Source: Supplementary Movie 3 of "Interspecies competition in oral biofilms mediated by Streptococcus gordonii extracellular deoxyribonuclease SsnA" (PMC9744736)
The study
The authors study extracellular deoxyribonucleases (DNA-cutting enzymes) and extracellular DNA (eDNA) in biofilms of oral bacteria, including mixed-species biofilms seeded from human saliva.

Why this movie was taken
To follow a mixed-species oral biofilm growing with and without NucB, an extracellular nuclease from Bacillus licheniformis. A BioFlux dual-inlet microfluidic channel was seeded with untreated human saliva, then fed at 37 °C with flowing cell-free saliva, here apparently without added sucrose (identified from the text and file order; the frames do not say). One channel is shown twice: phase contrast on the left, and on the right, labelled DNA, Yoyo-1 dye staining eDNA (green). The dashed white line divides the upper half (Control, no enzyme) from the lower half (NucB in the feed). The red arrow probably marks flow direction; the paper does not say. Images were taken every 10 min; the printed clock appears to be hours:minutes and starts at 00:00. Scale bar 50 µm.

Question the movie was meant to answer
How do biofilm and eDNA signal change over time in each half of the channel?

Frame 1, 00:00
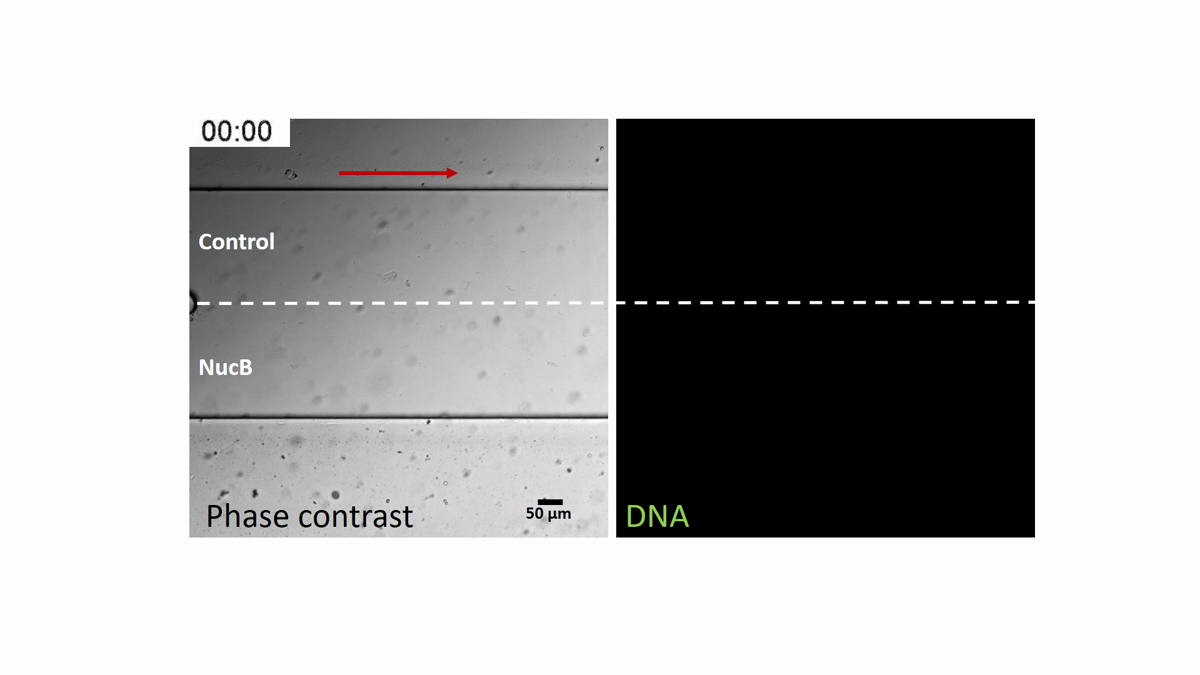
The system is a young oral biofilm community: bacteria from human saliva, probably mainly streptococci and other early colonisers, settling on a channel wall that salivary proteins are likely to coat. In the mouth, such pioneers bind a salivary film, divide, and recruit partner species by coaggregation. With only cell-free saliva flowing past, they must live largely on salivary glycoproteins and peptides, so growth should be slow. In many other biofilms, DNA released by lysis or secretion binds to cells and matrix polymers and helps hold the community together. NucB cuts that DNA. Laminar flow should keep the two feeds side by side with only slow diffusive mixing, so the same inoculum can be compared with and without the enzyme. Yoyo-1 enters intact cells poorly, so it reports eDNA plus DNA in dead, leaky cells.

At the start, the community has barely formed. Both halves are almost bare, with a few small, irregular, sharply focused bodies that could be bacterial clumps or salivary debris; the blurred spots also lie outside the channel and say little about colonisation. Yoyo-1 shows no detectable DNA in either half, so any eDNA is below display sensitivity, and NucB's effect cannot yet be judged.

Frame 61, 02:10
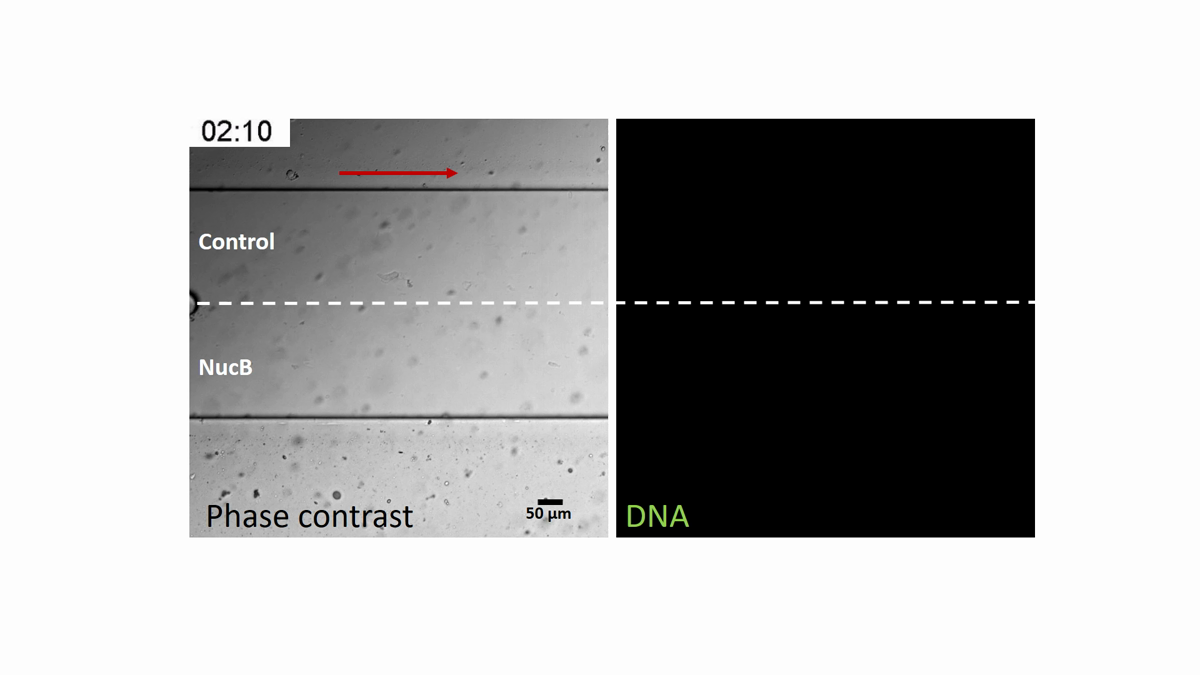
The community is adjusting to its lean saliva diet and growth is only just beginning, from tiny seeds already fixed to the wall in both halves. By 02:10 a speck in the NucB half, just below the midline and upstream, is darker and covers about three times its starting area. The first irregular clump in the control is slightly larger and clearly darker. Both keep their places, so they resist the flow, and such slow thickening in place fits cell division, perhaps with some capture of material. Other bodies barely change.

Glycoproteins must be broken down before their sugars and amino acids can be used, which would keep early growth slow. Single bacteria about 1 µm across, or a thin scattered layer of them, would be hard to see at this magnification, so other cells may have divided too.

Yoyo-1 shows no detectable DNA in either half. That argues against large-scale lysis or DNA release, though small amounts could fall below the display threshold. With the control also dark, the lack of DNA signal in the NucB half is not evidence that the enzyme is working.

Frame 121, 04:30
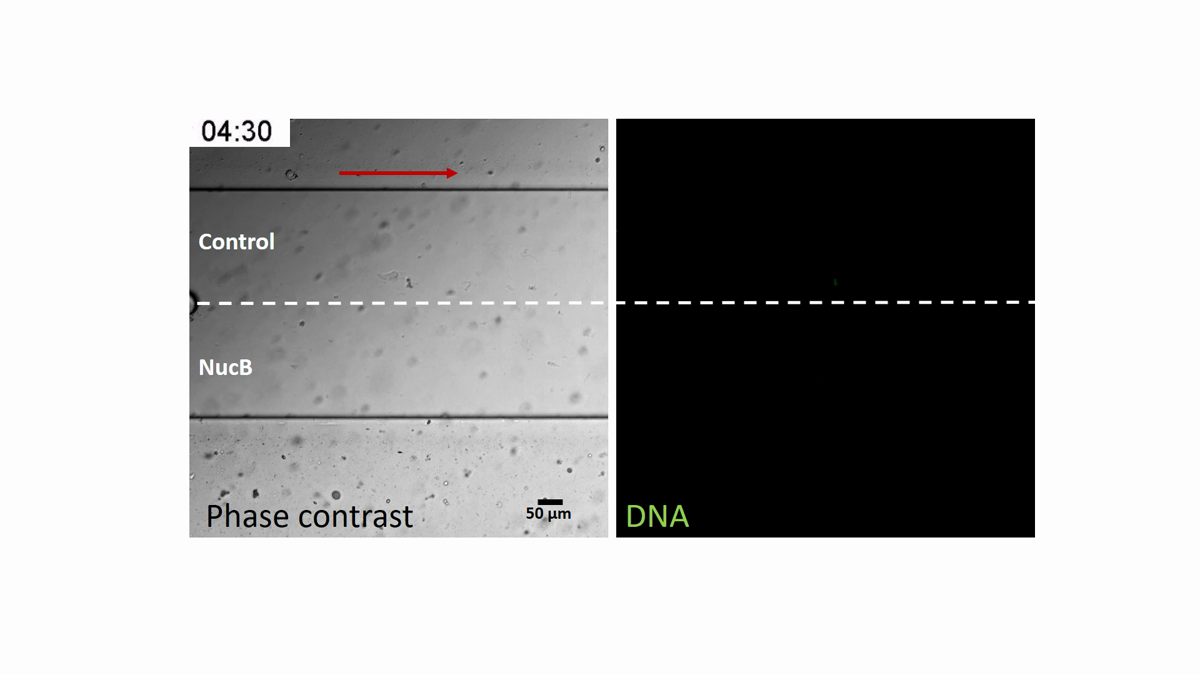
Small clumps are now growing in both halves, but DNA is detectable at only one of them. In the control, the first clump just above the midline darkens and roughly doubles its area over the movie so far. The NucB seed has grown to a similar size, and two smaller control clumps, one almost on the midline upstream and one farther downstream, become visible. All thicken gradually in place, which fits attached cells dividing, though they could also capture material from the flow. The paler, irregular body beside the first clump barely changes, so it probably differs in makeup, perhaps salivary debris beside living bacteria.

Yoyo-1 rises first over the first control clump, as a trace from about 03:00 and a very faint spot by 04:30. It could be eDNA from a few lysed or DNA-releasing cells, held among their neighbours, or DNA inside dead cells; host cell material could contribute too.

The NucB clump grows without stain, but so do the two small control clumps. One stained clump is too little to credit the enzyme, since the seeding itself was uneven.

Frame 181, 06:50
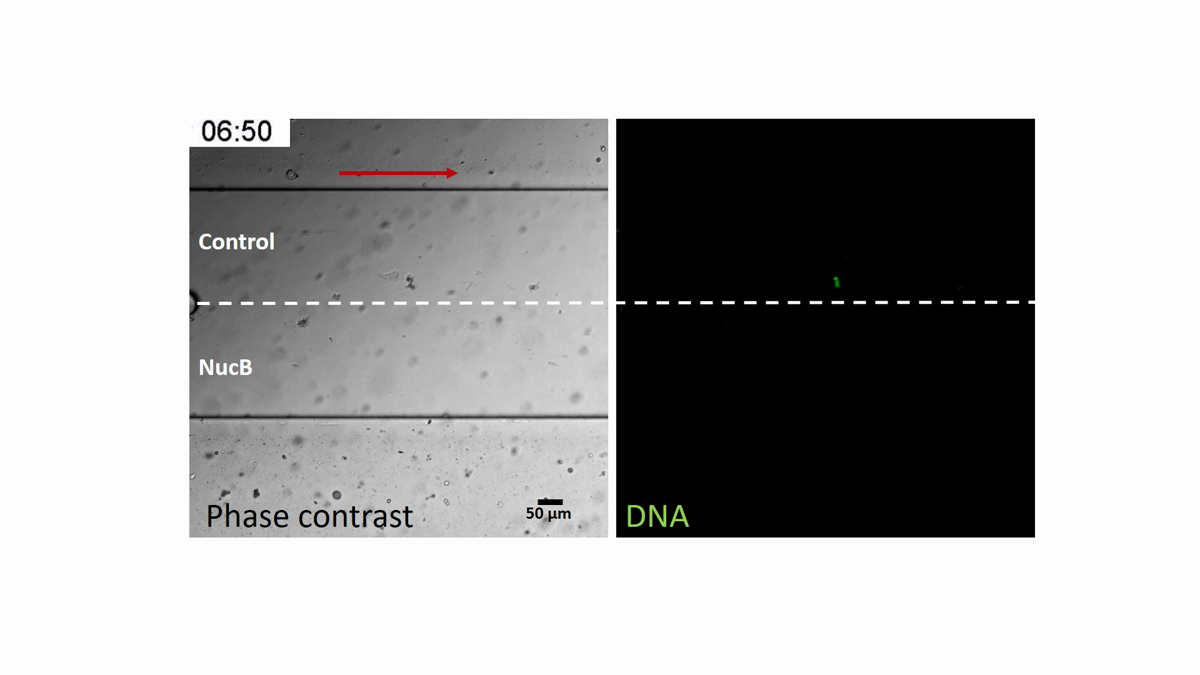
Growth proceeds at similar rates in the two halves, while DNA accumulates very unevenly. The first control clump and the NucB clump, which becomes broader and more ragged, each gain a little more than twofold in area between 04:30 and 06:50, doubling about every two hours. The two smaller control clumps enlarge as well. All stay where they were anchored, so cell division within attached clumps is the likely cause, perhaps helped by capture of drifting material. Attachment is not always lasting: a thin pale sheet lodges in the control around 05:50 to 06:00 and is gone ten minutes later.

Yoyo-1 over the first control clump rises steadily to a compact, two-lobed spot and doubles in under an hour, much faster than the clump itself grows. Lysis or DNA release is probably outpacing loss to the flow, although dead, permeable cells would look similar. The equally fast-growing NucB clump shows only a trace, from about 06:20. That is what DNA cutting without blocked growth would give, but the midline control clump is unstained and the downstream one is faint, so clump age or species makeup could explain it too.

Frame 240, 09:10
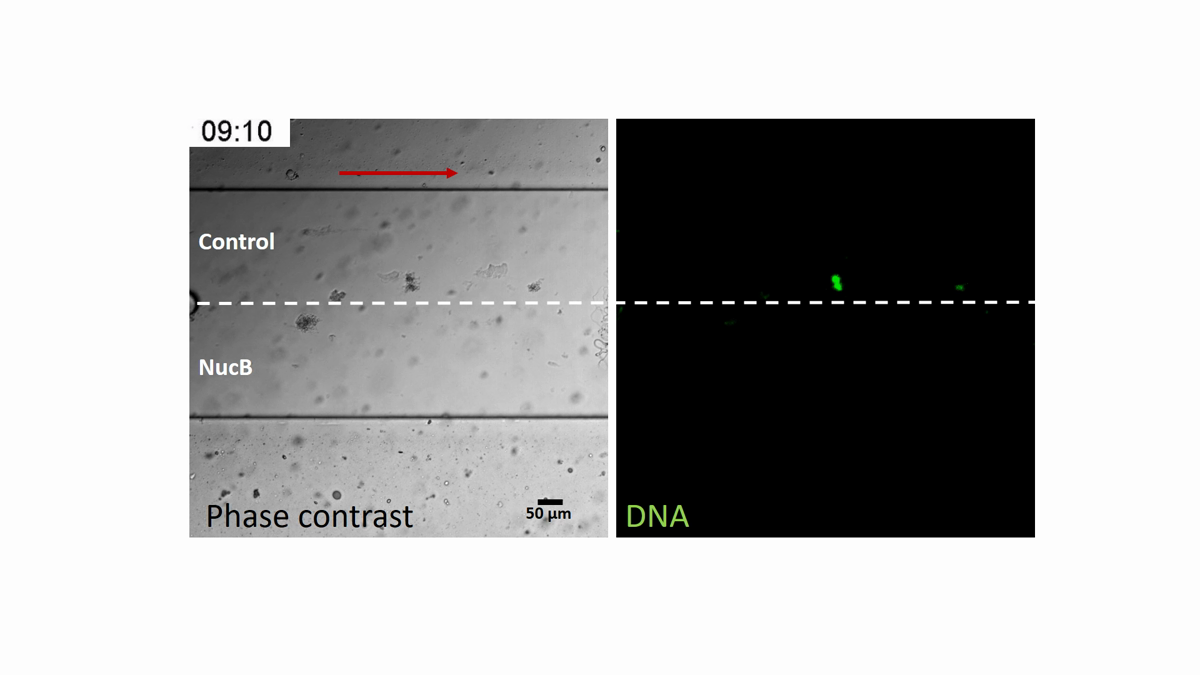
The community is now growing at several anchored clumps, and growth and DNA accumulation are clearly uncoupled. The NucB clump enlarges steadily to roughly 45 by 35 µm, more than doubling its area, with a granular, ragged edge that fits dividing cells held together. It carries only a trace of Yoyo-1, so NucB is not preventing growth here.

In the control, the first clump also about doubles in area while its Yoyo-1 signal rises about fourfold, and the downstream clump becomes visibly stained from about 07:00. This suggests continuing DNA release or cell death. Yet a control clump just upstream, almost on the midline, also thickens while nearly unstained. NucB may diffuse across to it, or its species may release little DNA.

Capture from the flow also contributes: a pale, unstained sheet appears abruptly in the control between 07:30 and 07:40 and stays, probably a salivary aggregate or a piece of loose biofilm. Far downstream, at the limit of view in the NucB half, looping strands appear from about 08:00 and extend gradually upstream. That fits growing chains or filaments, though captured strands may add to them.

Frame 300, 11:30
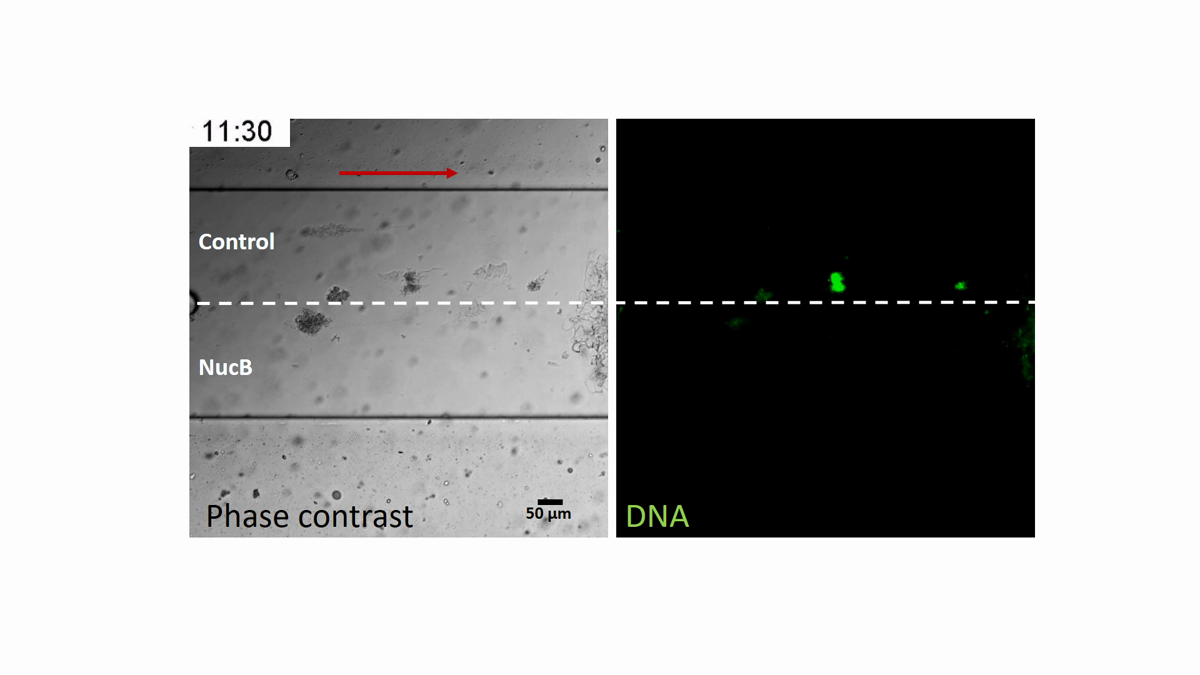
The community now spreads beyond compact clumps. Far downstream, the strands expand steadily into a looping network, mostly in the NucB half but also crossing into the control from about 09:40, as growing bacterial chains or filaments would. In the upper control, a thin streak thickens and lengthens downstream, probably cells growing or collecting along the flow, and stays essentially unstained. Capture can also fail: a pale mesh lodges in the NucB half just below the midline about 11:20 and is gone by 11:40.

The NucB clump enlarges about 2.5-fold in area, faster than the first control clump. DNA now becomes plainly detectable in that half: faint Yoyo-1 over this clump from about 10:00 and over the network from about 10:40. NucB therefore does not abolish the signal. DNA inside dead cells or shielded by matrix could escape cutting, or release could outpace it.

The first control clump remains far brighter, its stain widening as the clump itself widens. The midline control clump is also gaining stain and now carries several times more signal for its area than its NucB neighbour. This fits DNA cutting, but clump-to-clump differences still limit the comparison.

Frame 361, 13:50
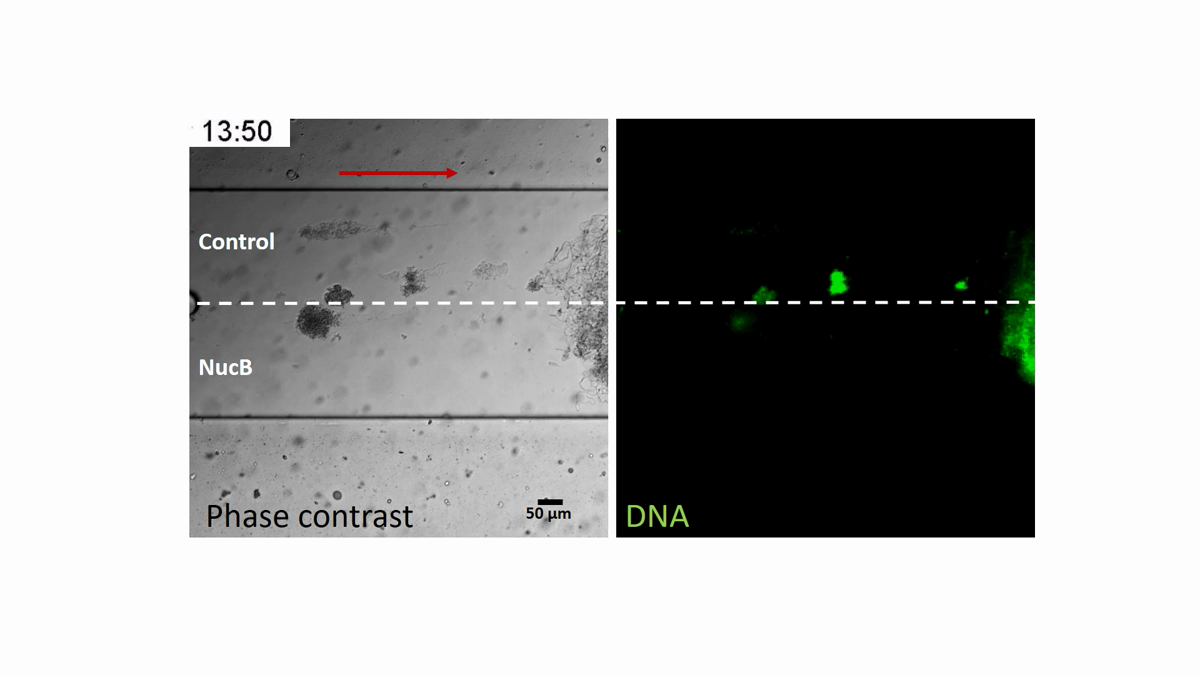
The downstream network is turning into a dense biofilm and becoming the community's largest DNA store, passing the first control clump soon after 12:00. It fills in and spreads across the midline, upstream and toward the upper wall, reaching the small stained control clump. This gradual advance against the flow fits growth of attached cells, probably with trapping of drifting material.

Yoyo-1 brightens first in the part of the mass in the NucB half, then spreads into its control part, clearly from about 13:00. The leading control edge stays mostly unstained, so DNA seems to accumulate after cells have packed in, probably through lysis or release within older, denser regions. Strong stain in the NucB half shows that enzyme in the feed is not clearing all DNA here. Dead cells or matrix may protect it, and so large a mass could also divert flow and mix the two feeds.

Upstream, the NucB clump nearly doubles in area and its stain roughly triples, yet remains faint. The control streak thickens and gains just a trace. The first control clump and its stained area each widen by roughly half, while its peak stain cannot rise further because the display is saturated.

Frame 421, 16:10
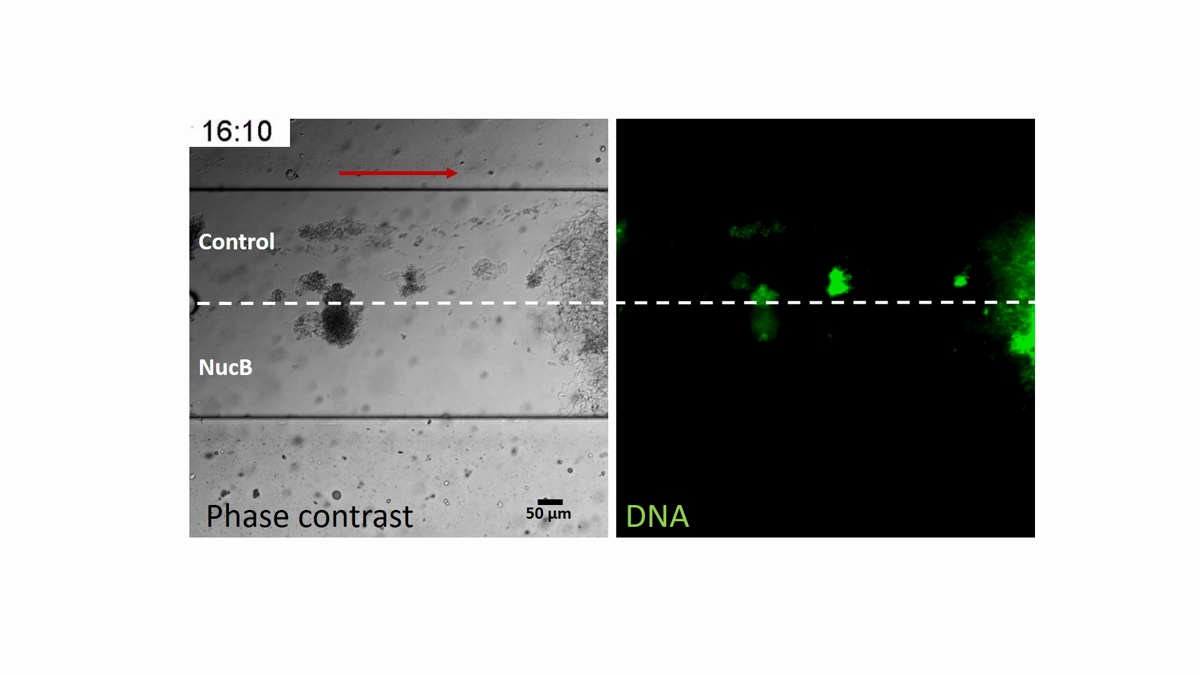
The NucB clump is no longer firmly fixed. From about 14:20 its dense core creeps downstream, roughly 40 µm by 16:10, coming to lie against the midline control clump. A thin, nearly unstained patch stays at the original site, so the core is probably pulling away from part of its base under drag. Cutting eDNA could weaken adhesion, but drag also rises with size. Its Yoyo-1 signal moves with it and more than doubles, so that DNA belongs to the clump.

In the control, a stained clump about 60 µm across passes through at 14:50. It lies about 110 µm farther downstream in the DNA image than in the paired phase image, and is gone by 15:00. A trail of small bodies now marks its course toward the downstream biofilm and persists, so it probably shed attached fragments as it tumbled past. Late in the interval, a faintly stained clump settles beside the midline clump (15:50) and stained material appears at the upstream edge (16:00).

Downstream, DNA spreads through the thickening control part. In the NucB half, largely unstained strands spread along the lower wall while the strongly stained area shrinks by about a third from 15:00, consistent with cutting or loss, though part of the mass is also out of focus.

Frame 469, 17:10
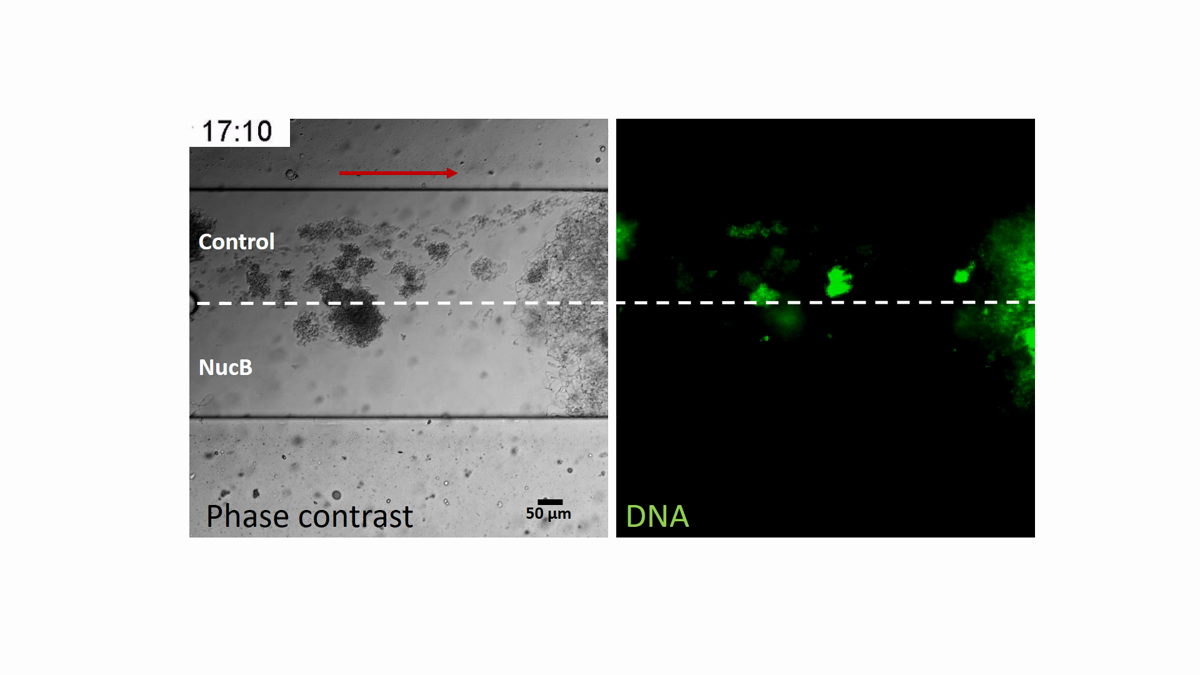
The control half is now being built largely by moving pieces of biofilm. From 16:40, ragged clumps enter from upstream. They creep about 30 µm by the first 17:10 image, then shift about 60 µm between images before gathering around the midline clump, while others settle or move on near the first control clump. Such stop-and-go travel suggests rolling or sliding while loosely attached. Most are faintly stained, so they hold together with little dye-accessible DNA. The stained mass at the upstream edge extends further into view, and this or similar biofilm may be shedding them. The clock sticks at 17:10 through five further images; if the ten-minute spacing continued, the movie ends at about 18:00.

The NucB clump broadens and slides about another 40 µm, slowing near the end, while the midline control clump stays put, so their anchorage differs. Its Yoyo-1 signal does not fade but rises slightly and moves with it, still well below the midline clump for its area.

Downstream, DNA spreads through the advancing control biofilm, which now matches or exceeds the NucB part. In the NucB half, faint stain spreads over a wider area, but its strongest core keeps fading. DNA may be cut or lost there while new, thinner stained growth appears around it.

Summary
A salivary community under flow builds biofilm by growth of anchored clumps, capture of drifting material and movement of cohesive pieces, while DNA accumulates unevenly among them. Seeds in both halves grow slowly from the first two hours, doubling in area about every two hours by mid-movie. Yoyo-1 signal appears first over one control clump, as a trace from about 03:00 and a faint spot by 04:30, and then rises faster than that clump grows. The NucB clump reaches roughly 45 by 35 µm by 09:10 almost unstained. From about 08:00 a strand-like network enters view far downstream and spreads across the midline. By 13:50 it is the largest DNA store, with strong stain in the NucB half and weaker stain in the control. From about 14:20 the core of the NucB clump creeps downstream, leaving a thin patch behind. At 14:50 a stained clump passes through the control and a persistent trail of fragments appears. From 16:40 ragged, mostly faintly stained clumps enter the control half and gather there. By the end, biofilm is scattered over much of the control half, whereas the NucB half holds mainly one large clump, the patch it left and the downstream network.

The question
The movie answers this partly. Biofilm and DNA signal increase in both halves, with DNA detectable first in the control. The NucB clump at first grows as fast as the control clumps, so NucB does not stop growth. Outside the downstream network, the control half carries roughly 5 to 14 times more Yoyo-1 signal than the NucB half from 11:30 onward, and the NucB clump stays weaker for its area than the stained control clumps. With the network included, the NucB half holds more signal at 13:50, but its strongest stain later fades and the control half ends with about twice as much. In a companion movie of the study with the two sides swapped, the NucB half again holds little DNA, though feeding conditions may differ. This fits NucB reducing eDNA without abolishing it. One channel, uneven seeding, late arrivals from upstream, possible mixing of feeds, display saturation and stained dead cells prevent firm attribution to the enzyme.

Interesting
DNA is uncoupled from clump growth, even within the control: the first clump is bright by 09:10 while the midline one thickens nearly unstained. Species may differ in lysis or DNA release. The pattern is clear; the cause is a guess. Species-specific FISH with a membrane-permeability stain and an antibody to DNA could test it.

Cohesion and wall attachment appear separable. The core of the NucB clump slides as one mass while a patch stays behind, and mobile control clumps hold together with little stain, so proteins, polysaccharides or coaggregation may bind cells. The stained control clump at 14:50 seems to shed fragments instead. I am moderately confident. Protease, glycan-degrading enzymes and heat-inactivated NucB could be compared under stepped shear.

DNA stain lags behind the downstream biofilm's advancing control edge (13:50), then spreads into it by 17:10. Older, denser regions may lyse or retain DNA, although slow dye entry or thickness could contribute. In other work, dental plaque contains DNA structures that resist mammalian DNase I [PMC12089357]; whether NucB spares such DNA here is unknown. Confidence is moderate for the lag and low for its cause. Confocal time-lapse with viability and lysis reporters would help.

